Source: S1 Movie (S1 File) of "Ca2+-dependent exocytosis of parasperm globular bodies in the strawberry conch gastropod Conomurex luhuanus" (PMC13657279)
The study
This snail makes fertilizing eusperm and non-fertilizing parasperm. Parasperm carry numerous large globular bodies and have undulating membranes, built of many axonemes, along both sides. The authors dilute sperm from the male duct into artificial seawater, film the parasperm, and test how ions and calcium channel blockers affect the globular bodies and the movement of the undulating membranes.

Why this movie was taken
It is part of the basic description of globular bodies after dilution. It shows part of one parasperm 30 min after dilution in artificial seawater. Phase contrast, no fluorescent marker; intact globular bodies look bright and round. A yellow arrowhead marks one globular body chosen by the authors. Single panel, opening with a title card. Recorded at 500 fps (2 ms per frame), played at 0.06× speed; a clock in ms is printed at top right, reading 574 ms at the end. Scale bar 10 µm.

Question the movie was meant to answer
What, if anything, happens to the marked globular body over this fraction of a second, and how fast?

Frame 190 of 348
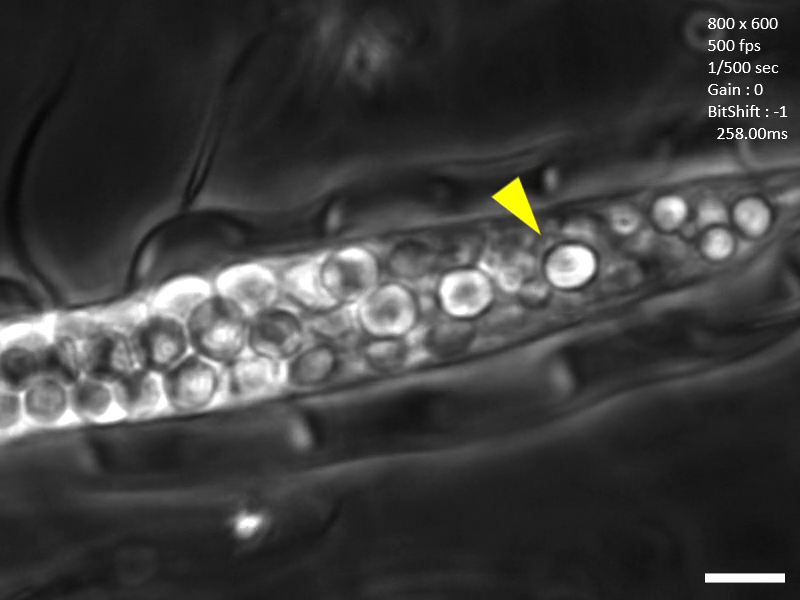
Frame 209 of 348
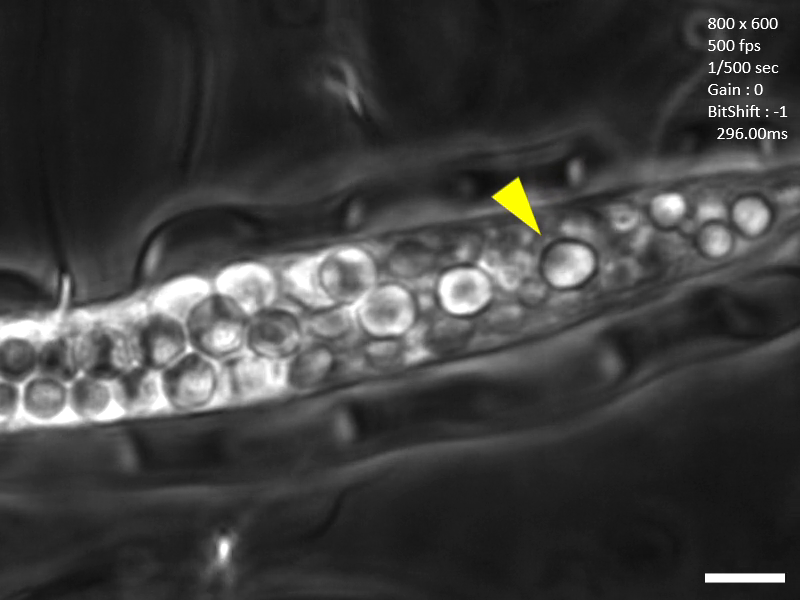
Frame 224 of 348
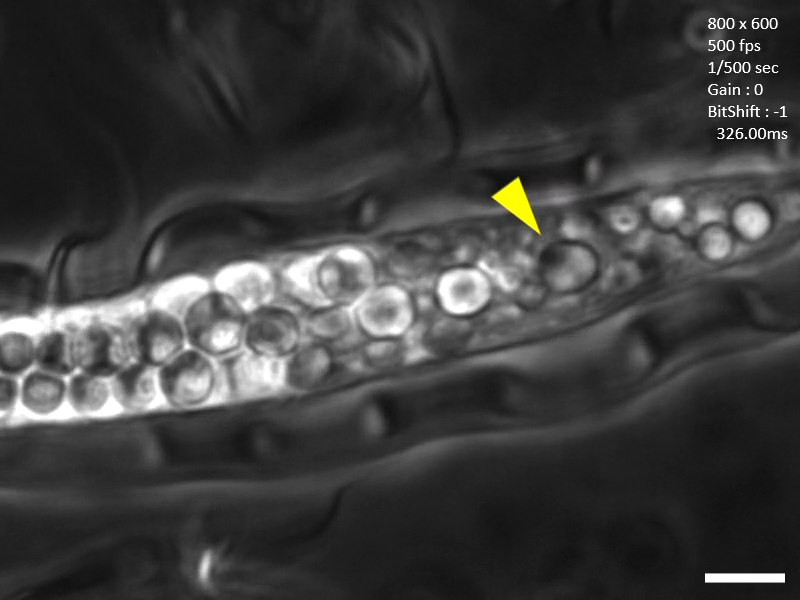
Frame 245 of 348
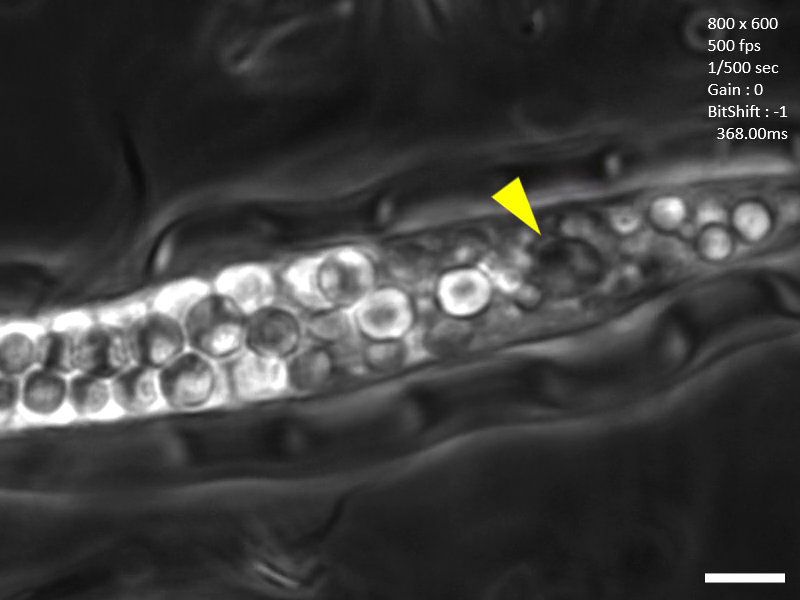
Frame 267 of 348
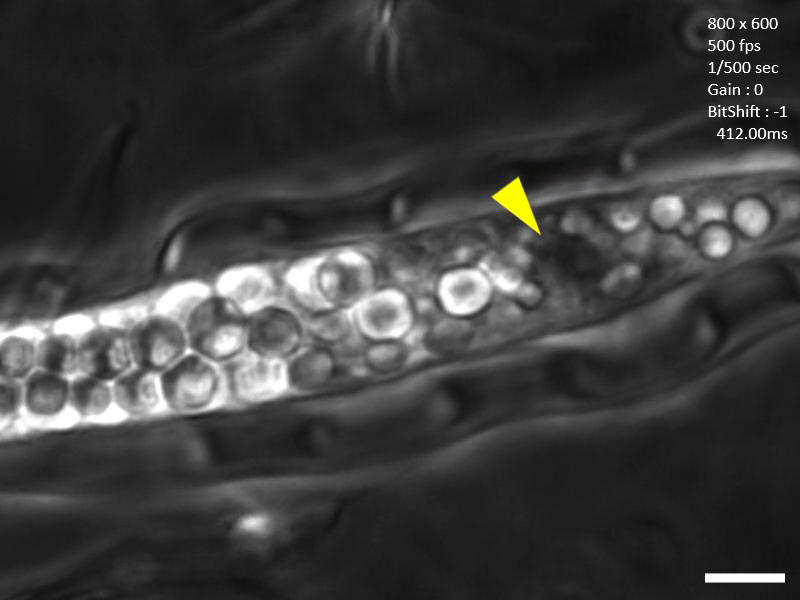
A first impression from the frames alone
A very large secretory body loses its contrast as a one-sided front while swelling, over about 120-140 ms. Seen: shading starts at about 268 ms on the sector facing the packed end and near flank. It sweeps across the body, which widens from about 7 by 6 to 8 by 7 µm, while the opposite rim stays visible as an arc to about 336-354 ms. Near-complete loss comes at 390-412 ms. Nearby bright bodies do not follow. Established: condensed mucin-type granules hydrate and swell after a fusion pore opens. Inference: a single opening admits water and a hydration front crosses the dense matrix, so the duration may be set by matrix hydration and not by membrane fusion. If so, front speed should scale with body size.

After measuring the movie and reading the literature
One snail-sperm secretory body fades from one side
In the one discharge filmed, a large secretory body in a snail's helper sperm began losing its contrast on one side, about 30-40 thousandths of a second before most of the far side, and its outline grew by roughly a fifth as it faded.

What this material cannot test comes first: the site of opening, water entry, and scaling with body size. There is one discharge, in one cell and one focal plane, and Fig 3C, which shows such an event, could not be opened.

A parasperm of this conch carries dozens of dense secretory bodies and discharges them after dilution. The first reader saw one fade from one side while swelling. The body is clipped to white beforehand and its upper-left was dimmer from the start, so uniform fading might have imitated a front.

I used only pixels that never clip, each against its own baseline, in coordinates tied to the tracked rim. In this 1 of 1 event the one-sided start survives. Upper-left pixels reach 80% of baseline at 272 ms; the centre, right and bottom reach it at 306-310 ms from similar brightness. The gradient, about 8-9 ms/µm, holds across levels and grid shifts; uniform fading gives at most 3.3, and an imposed front is recovered. Two usable neighbours stay steady; three others were poor controls.

Several measurements limit the word 'front'. The lower-right, directly opposite, fades slightly before the right and bottom flanks. A plane explains 63% of the variance in timing early but 29% by half-loss. Late fading is nearly proportional on both sides. Each spot takes 42-48 ms to fall from 80 to 40%, as long as the delay across the body, so the total of about 125-145 ms is not a transit time. Rim contrast gave no one-sided order, and the centre briefly brightened, a warning that phase-contrast brightness does not track mass simply.

The outline grows 18-20% in area by about 340 ms. Swelling becomes detectable about 16 ms after dimming, but smaller swelling could have begun sooner.

A localized opening near the upper-left, followed by water entry and loss of contents, is my preferred reading, at about 0.55. An opening on the upper or lower face, or simple outflow, would also fit. The claim that matrix hydration sets the duration is untested and I give it about 0.2.

The source text reports the darkening, its duration below 0.2 s, fusion pores and gradual diffusion of contents, but not direction or swelling. Part of the response to reviewers is unread. Swelling on fusion is known in large fly glue vesicles. What remains new is a 2 ms timing of one body: a modest new case of a known process.

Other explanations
Not mutually exclusive.
1. Outflow of contents through a side opening, with no hydration front (about 40%). For: nearly all contrast is lost with modest swelling. Against: no plume identified in difference images, though unlabelled solute may be invisible.
2. Opening on the upper or lower face, oblique to the image (about 25%). For: order is not monotonic across the body. One focal plane cannot exclude it.
3. Uneven thickness or matrix made visible by phase-contrast nonlinearity, with more nearly uniform loss (about 10%). For: near side dimmer from the start, centre brightens briefly, late fading proportional. Against: upper-left leads areas of similar starting brightness by 30-40 ms. My synthetic control does not model nonlinear contrast.
4. Uniform fading disguised by clipping alone (under 5%). Against: unclipped pixels and synthetic control.
5. Drift or focus (about 3%). Against: two neighbours steady, 2 px shifts do not matter. Slightly for: three bodies at the right end changed brightness before the event (for example 116 to 91), so local tracking or focus there is imperfect.
6. Fusion with an emptied neighbouring compartment (about 10%): not excluded.

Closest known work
Nearest opened paper: PMC10501449 (passages). Drosophila salivary glue vesicles, about 5 µm after swelling, swell at fusion (+27% area, +47% volume in the example given); pore expands for 68 s, then release with actomyosin, 121 s. Same: large secretory vesicle that swells on fusion. Differs: minutes rather than about 0.13 s; actively squeezed. Left as new: a one-sided start and swelling timed at 2 ms in 1 parasperm globular body.
PMC13657279 (source, opened): same event, under 0.2 s; text has no direction or swelling.
PMC6026207 (passages): hagfish mucin vesicle rupture and swelling in seawater; cites single-vesicle swelling studies by Herr et al. that I did not open.
PMC9271582 (passages): same snail; globular bodies and their loss, no kinetics in those passages.
PMC4359923, PMC5081536: abstracts only.
Classic mucin-granule hydration work is recalled, not checked; whether a directional loss has been published there is unknown.

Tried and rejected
Free-form rim tracker failed, catching a structure below the body; replaced by a constrained ellipse. Ellipse areas after about 340 ms (48-52 µm2) rejected because the fit runs beyond the visible rim. Raw threshold maps and sector curves set aside for clipping. Rim contrast by sector showed no one-sided order. External plume: none identified. Three right-end neighbours rejected as controls because their brightness changed before the event. Second event for a size test: none noticed, by eye only. The bottom-sector half-time of 394 ms is unreliable, being edge pixels affected by swelling and background.

